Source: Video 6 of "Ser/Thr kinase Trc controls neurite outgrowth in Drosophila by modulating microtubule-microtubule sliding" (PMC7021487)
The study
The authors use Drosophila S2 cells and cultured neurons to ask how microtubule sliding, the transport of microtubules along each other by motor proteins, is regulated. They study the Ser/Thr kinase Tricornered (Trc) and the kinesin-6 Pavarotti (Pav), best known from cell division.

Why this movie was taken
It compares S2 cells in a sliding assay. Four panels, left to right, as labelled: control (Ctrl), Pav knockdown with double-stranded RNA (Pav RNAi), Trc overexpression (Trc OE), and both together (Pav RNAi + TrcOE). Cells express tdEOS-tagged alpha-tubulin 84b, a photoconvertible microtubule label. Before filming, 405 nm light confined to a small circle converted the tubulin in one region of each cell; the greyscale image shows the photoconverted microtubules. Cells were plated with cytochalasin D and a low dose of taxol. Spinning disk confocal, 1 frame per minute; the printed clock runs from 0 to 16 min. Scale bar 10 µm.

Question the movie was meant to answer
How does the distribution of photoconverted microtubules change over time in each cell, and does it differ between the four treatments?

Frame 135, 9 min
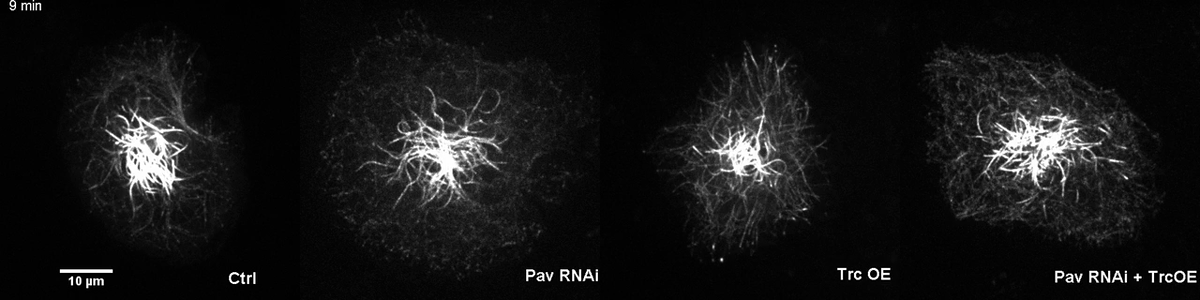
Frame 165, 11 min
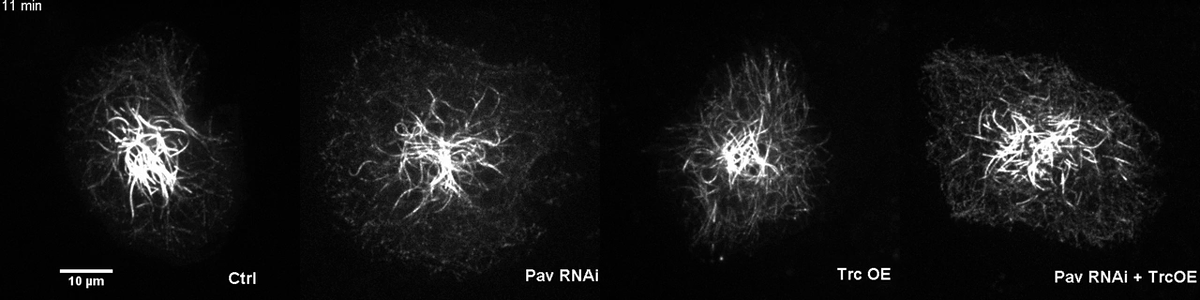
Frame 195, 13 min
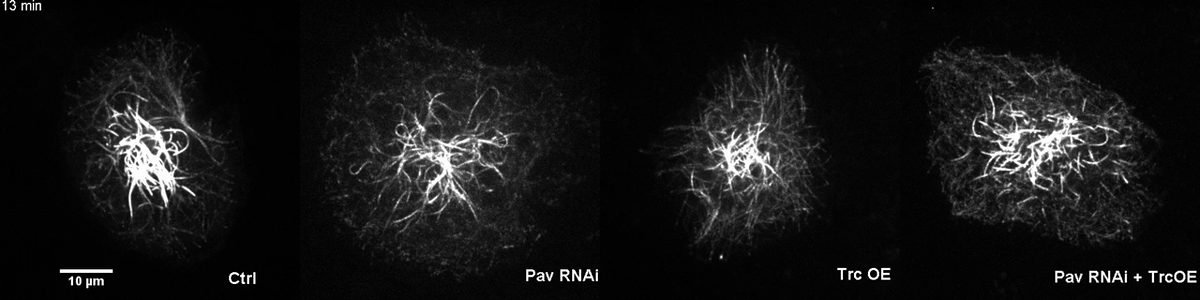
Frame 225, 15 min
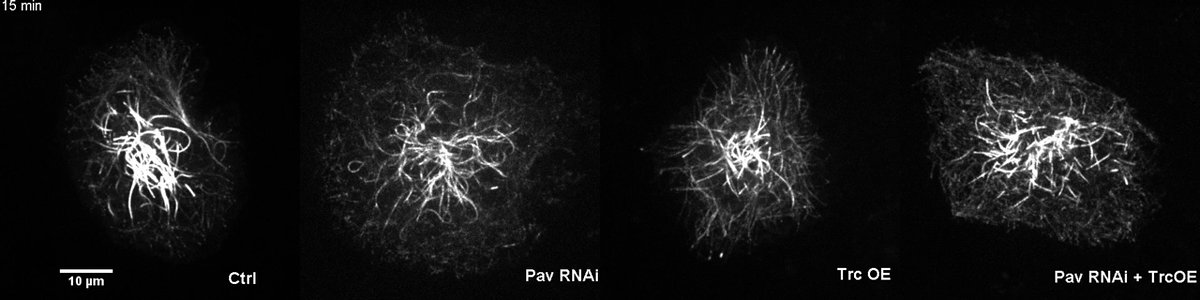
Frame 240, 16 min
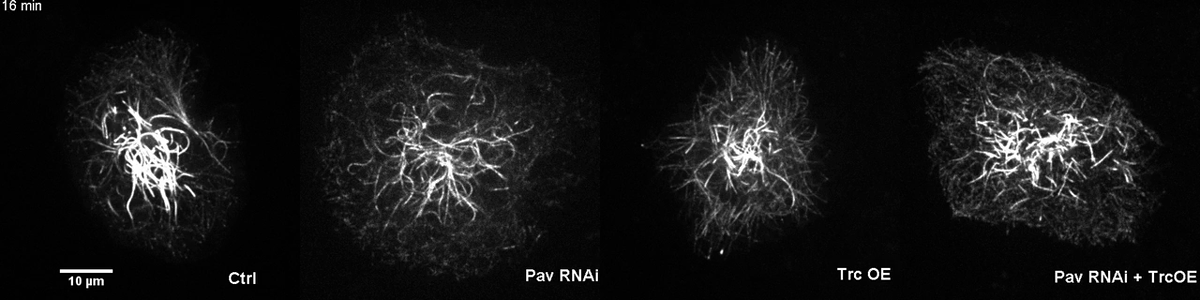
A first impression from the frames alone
A bright star-like node forms away from the core and stays put while filaments fan out from it. Seen: from 12 to 16 min a compact bright spot sits at nearly the same place on the upper-left flank. Several filaments converge on it, most clearly at 14-16 min, when they splay from it as a small fan while the core thins. The notes do not describe it. Known: minus-end-directed motors and end-binding proteins can gather microtubule ends into asters, and kinesin-1 sliding can sort filaments by polarity. Inference: some sliding filaments may be collected by their ends into a secondary focus when the midzone crosslinker is depleted. The spot could also be a crossing point, a bundle seen end-on, or a filament held at a membrane contact. Its persistence over about 4 min argues against a chance crossing but does not exclude it.

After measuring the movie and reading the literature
A lasting microtubule crossing resembles a small star
In one fly cell with reduced Pavarotti, several microtubules meet at a spot that lasts at least eight minutes and comes to look like a small star, but it starts as a crossing, shows no lasting gain in brightness, and spots passing the same test occur in 4 of 6 control cells.

What cannot be settled comes first. The movie has one tubulin channel, one plane and one frame per minute, so shared ends, polarity, depth and the motor are untested. The observation is one node in one cell.

The assay marks old microtubules in a disk and watches them spread. In the Pav-depleted cell of Video 6 the reader saw a bright spot at 12-16 min with filaments fanning from it, and proposed that sliding filaments are gathered by their ends.

The spot is real. It is tracked at all nine time points from 8 to 16 min, within 1.1 um by centroid (1.6 um by detector peak), with panel shift at most 1.8 px. It has five or six arms at 11-14 min and three at the end.

Its history favours an ordinary junction. The place is a crossing by 8-9 min, at the rim of the conversion disk. Flux rises about 20% to 12 min and ends slightly below its 8 min value, with clipping as a caveat. Core-side signal falls from 132 to 48 while the outer side ends near where it began. That clearing is not special to the node: its azimuth kept 0.43 of its signal, the range elsewhere being 0.36-0.94. The star therefore probably comes into view as the core thins; whether filaments slid, shortened or left focus was not tested.

A strict version of the detector that recovers the node finds 26 junctions in 10 of 21 cells: five in 4 of 6 control cells, one in 3 cells with Pav RNAi alone, but nine in the single Pav RNAi + TrcOE cell and seven in one Trc-rescue cell that retains Pav. This refutes absence from controls but cannot measure a rate. The control cell in the same movie has a junction that also ends as a compact spot, with similar flux.

Three measurements or views go against my reading. The node is one-sided at 6 of 9 time points, more than any control hit. A bundle's inner end meets the spot between 11 and 12 min. And flux does rise temporarily. They keep an end focus at about 0.15, equal to a vertical or pinned filament. Nor is the node quieter than other bright filaments, so active anchoring has no support.

The paper measures only spread beyond the circle. Fig. 3A shows this cell with the site unmarked, and Figs 1, 2, 4 and the Fig. 3 supplements do not show such a node. The nearest paper opened reports minus-end accumulation at S2 process tips. What is left is a description of one persistent junction, scored low.

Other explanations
(a) Motor-made focus of microtubule ends (first reader): about 0.15. For: one-sided fan, high one-sidedness (6 of 9), bundle end meeting the spot at 12 min, transient flux rise. Against: crossing already there at 8-9 min, no net gain, look-alikes in 4 of 6 controls. Needs EB1/CAMSAP markers; cannot be run.
(b) Filament turned along the optical axis, or pinned at a membrane or substrate contact: about 0.15. For: compact spot outlasts its arms at 16 min. Against: several arms at 11-14 min. Needs a z-stack; cannot be run.
(c) Centrosome or nucleating site: about 0.04. Inference: new polymer from unconverted tubulin would be dim, so the arms are old filaments.
(d) Display, drift or compression artefact: about 0.01 (9 independent images, shift at most 1.8 px).
Separate question, dependence on Pav loss: not supported and not excluded. Control 5 hits in 6 cells, Pav RNAi alone 1 in 3, but Pav RNAi + TrcOE 9 in 1 cell; Trc rescue with Pav present 7 in 1 cell, TrcOE 0 in 1. Cells are too few and counts depend on display scaling and filament density.

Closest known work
Nearest opened: PMC4739764 (del Castillo 2015, passages): in S2 cells and neurons kinesin-1 pushes minus ends outward, and without cortical actin or dynein CAMSAP3-marked minus ends accumulate at process tips. Same cells and motor; differs in location (process tips, not the cell body) and in having end markers. What is left as new: only the description of one persistent one-sided junction in the cell body, without proof of shared ends.
PMC12516129 (passages): non-centrosomal asters in Xenopus extract with plus ends at the centre, which need kinesin-6 MKLP2. Same idea of a star without a centrosome; different system and kinesin-6 paralogue, and the dependence runs opposite to the proposal that loss of a kinesin-6 permits a node. It cites motor-made asters in vitro and taxol/dynein asters, not read here.
PMC7021487 (source, opened): same cells, measures spread only.
Not opened, search openings only: PMC6037785 (HSET minus-end asters in vitro), PMC4943857 (Patronin/Shot cortical foci). Earlier Pavarotti and kinesin-1 sliding papers cited by the source (Del Castillo 2015, Jolly 2010) were not returned by my searches and were not read.

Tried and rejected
Formation at 12 min: rejected, traceable from 8 min. Absence from controls: rejected. Net accumulation of signal: not seen, limited by clipping. Node-specific core-side clearing: not distinctive, second lowest of eight azimuths, so I no longer treat it as special to the node. Node quieter than other bright filaments: not shown; pixel change 55/75/39/68 at the node against 46/62/55/82 elsewhere. First detector also hit labels and scale text in movie 8; replaced. Loose detector gave 54 hits in 16 of 21 cells (15 in 5 of 6 controls, 4 in 2 of 3 Pav RNAi); the strict one 26 in 10 of 21, its cut-offs chosen after seeing this node. Both still accept plain crossings, so they are upper estimates. Visual sorting of the gallery was not blind. A check output was truncated. Neuron movies not opened (different geometry).

